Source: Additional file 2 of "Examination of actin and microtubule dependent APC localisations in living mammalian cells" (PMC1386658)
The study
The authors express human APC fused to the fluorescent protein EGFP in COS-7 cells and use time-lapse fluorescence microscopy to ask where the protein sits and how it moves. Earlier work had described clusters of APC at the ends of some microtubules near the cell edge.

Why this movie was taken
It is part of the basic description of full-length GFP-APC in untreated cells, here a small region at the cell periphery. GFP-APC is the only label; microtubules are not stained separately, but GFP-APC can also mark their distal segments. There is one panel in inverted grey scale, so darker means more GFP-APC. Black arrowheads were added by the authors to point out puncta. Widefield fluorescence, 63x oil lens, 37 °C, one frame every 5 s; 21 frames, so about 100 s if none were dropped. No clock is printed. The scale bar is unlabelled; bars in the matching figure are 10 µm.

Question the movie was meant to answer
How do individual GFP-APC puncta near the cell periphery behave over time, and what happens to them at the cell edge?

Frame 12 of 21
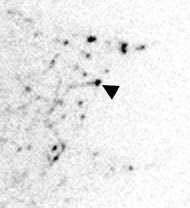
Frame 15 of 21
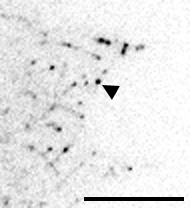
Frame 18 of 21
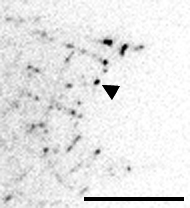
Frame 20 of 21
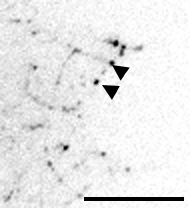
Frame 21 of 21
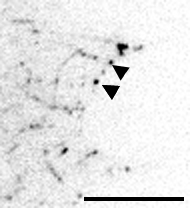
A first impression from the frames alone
An advancing APC-coated segment meets an earlier APC path and turns sharply onto it toward the edge. Seen: a decorated segment behind the margin advances obliquely by about 0.5-1 µm per 5 s in frames 16-19. It reaches the line already used by the second outward assembly, where a weak, nearly stationary punctum sat in frames 15-19. In frame 20 decoration bends there by very roughly 80-90 degrees. In frame 21 two puncta lie past the bend on the older path, the leading one about 1.7 µm further on. The notes describe a curved path and a possible growing end, but not the corner. Inference: an unguided growing end is unlikely to bend this sharply. A growing microtubule could be guided along another, or APC could change tracks at a crossing. In neurons, APC/EB1/kinesin-2 complexes have been linked to steering growing ends along existing microtubules, so similar steering in COS-7 cells would be notable. Alternatives are two crossing tracks lit in succession, or local APC condensation on the older path.

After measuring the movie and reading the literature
A labelled microtubule seems to turn at a crossing
In one living cell, a growing line of APC protein reaches a track already used by other APC spots and the labelling then forms a corner of roughly 60-75 degrees, but because spots were already moving along that track the movie cannot show that the growing end itself turned.

The test that would decide this, tubulin and growing-end labels at 1 s or faster, cannot be run here; whether a microtubule end turned is therefore untested.

GFP-APC marks spots and faint distal stretches of microtubules near the edge of a COS-7 cell. The first reader saw a decorated line advance obliquely, meet a path already used by an outgoing spot, and bend onto it. The visible event is real. The oblique front is nearly still in frames 14-16, moves about 0.4-0.9 µm per 5 s in frames 17-19, and meets the older line near (77,49). A bright corner appears in frame 20, and in frame 21 two clear puncta lie beyond it, the leading one about 1.65 µm from the bend. The turn is 60-75°, not 80-90°. Drift and repeated frames do not account for it, and the corner is about 2 µm inside the margin.

For turning: decoration is continuous through the bend, none continues straight ahead in frame 21, and near x=83 the new punctum lies about 2 px to the inner side of the earlier path, though not at x=95. Against: spots were already moving out along the older path before the lines met, one by about 1 µm between frames 18 and 19. The nearly stationary spot just upstream dropped (2718 to 1135) as the corner gained (1112 to 3044), and weak frame 20 spots precede the later puncta. Total signal on the path in frame 21 stays within its earlier range. A chain of 0.6-0.9 µm steps along the older path explains the puncta without a turning end (inference). I favour this at about 50%, with true turning about 28%.

Three contacts were picked out by eye. Two end with decoration bent onto the older line: this one, and one in S3, near the margin and unfinished. The third, in frames 8-11, made a similar caret, then reached past the path. None of the three is a proven turn. S1, S4 and S5 gave no clear case.

Figure 4H prints the corner without comment, and the passages read do not discuss turning at crossings. Guidance along existing microtubules is established in Drosophila neurons, where loss of the kinesin-2 subunit Kap3, linked to EB1 through APC, cuts turning from 64.2% to 9.1%. A proven turn here would only add a cell type and APC as the visible label.

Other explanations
1. The growing end turned and followed the older microtubule: about 28%. For: continuous bent decoration in frames 20-21, no straight extension, corner inside the margin, sideways offset of the puncta near x=83, partial repeat in S3. Against: only two frames; no tubulin or EB label; puncta already flowing on the older track; the apparent 1.65 µm advance after the bend exceeds the 0.4-0.9 µm steps before it, though it is within the paper's 18 ± 8.4 µm/min; in S2 frames 10-11 another oblique line reached past the same path (weak spot at (68,38), contrast 19; profile).
2. APC changed track at the crossing while neither microtubule turned: about 10%. Not separable here.
3. One pre-existing, strongly curved microtubule with decoration moving along it: about 8%. For: the oblique line is itself curved. Against: the two lines carried separate decoration in frames 15-19.
4. Noise, drift or splicing: under 4%.
Deflection by the cell margin: unlikely for S2, plausible for S3.

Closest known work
Nearest: PMC7394546 (passages read). Drosophila neuron EB1-GFP comets turn and are guided along adjacent microtubules: 64.2% of 257 comets turned in controls, 9.1% of 386 after Kap3 RNAi. It cites Mattie 2010 for Kap3 binding EB1 via APC, and Chen 2014 and Doodhi 2014 for in vitro reconstitution. Same: an end turning at an existing microtubule, APC in the proposed link. Different: fly neurons, EB1 marks the end, turning counted and genetically tested. Left as new, only if turning were proven here: the COS-7 setting and APC itself as the label.
PMC5940173 (passages read): Apc links kinesin-2 to growing ends for steering at dendrite branch points; it asks how Apc2 is placed.
PMC4895226 (keyword passages read): APC binds kinesin-1 and kinesin-2 for peripheral localisation in fibroblasts; no turning event in the passages returned.
PMC6050278 and PMC11617872 (openings only): APC family and microtubule dynamics.
Mattie 2010, Chen 2014 and Doodhi 2014 were not opened. Earlier Xenopus APC-GFP work (reference 6) did not come up in the searches and was not opened.

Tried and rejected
Automatic tip threshold along the oblique axis: failed, jumped to the older line from frame 15 on; not used. Kymograph along the bent path: a continuous diagonal through the corner, consistent with turning but also produced by puncta from the older path, so not decisive. Margin deflection: unlikely for S2. Drift and duplicate frames: rejected. Sub-pixel path offset: about 2 px inward near x=83, negligible at x=95, so mixed. Signal budget along the older path: no excess over earlier frames, permissive only. Early caret in frames 8-9 as a second turn: not accepted, because the oblique line then reaches past the path.

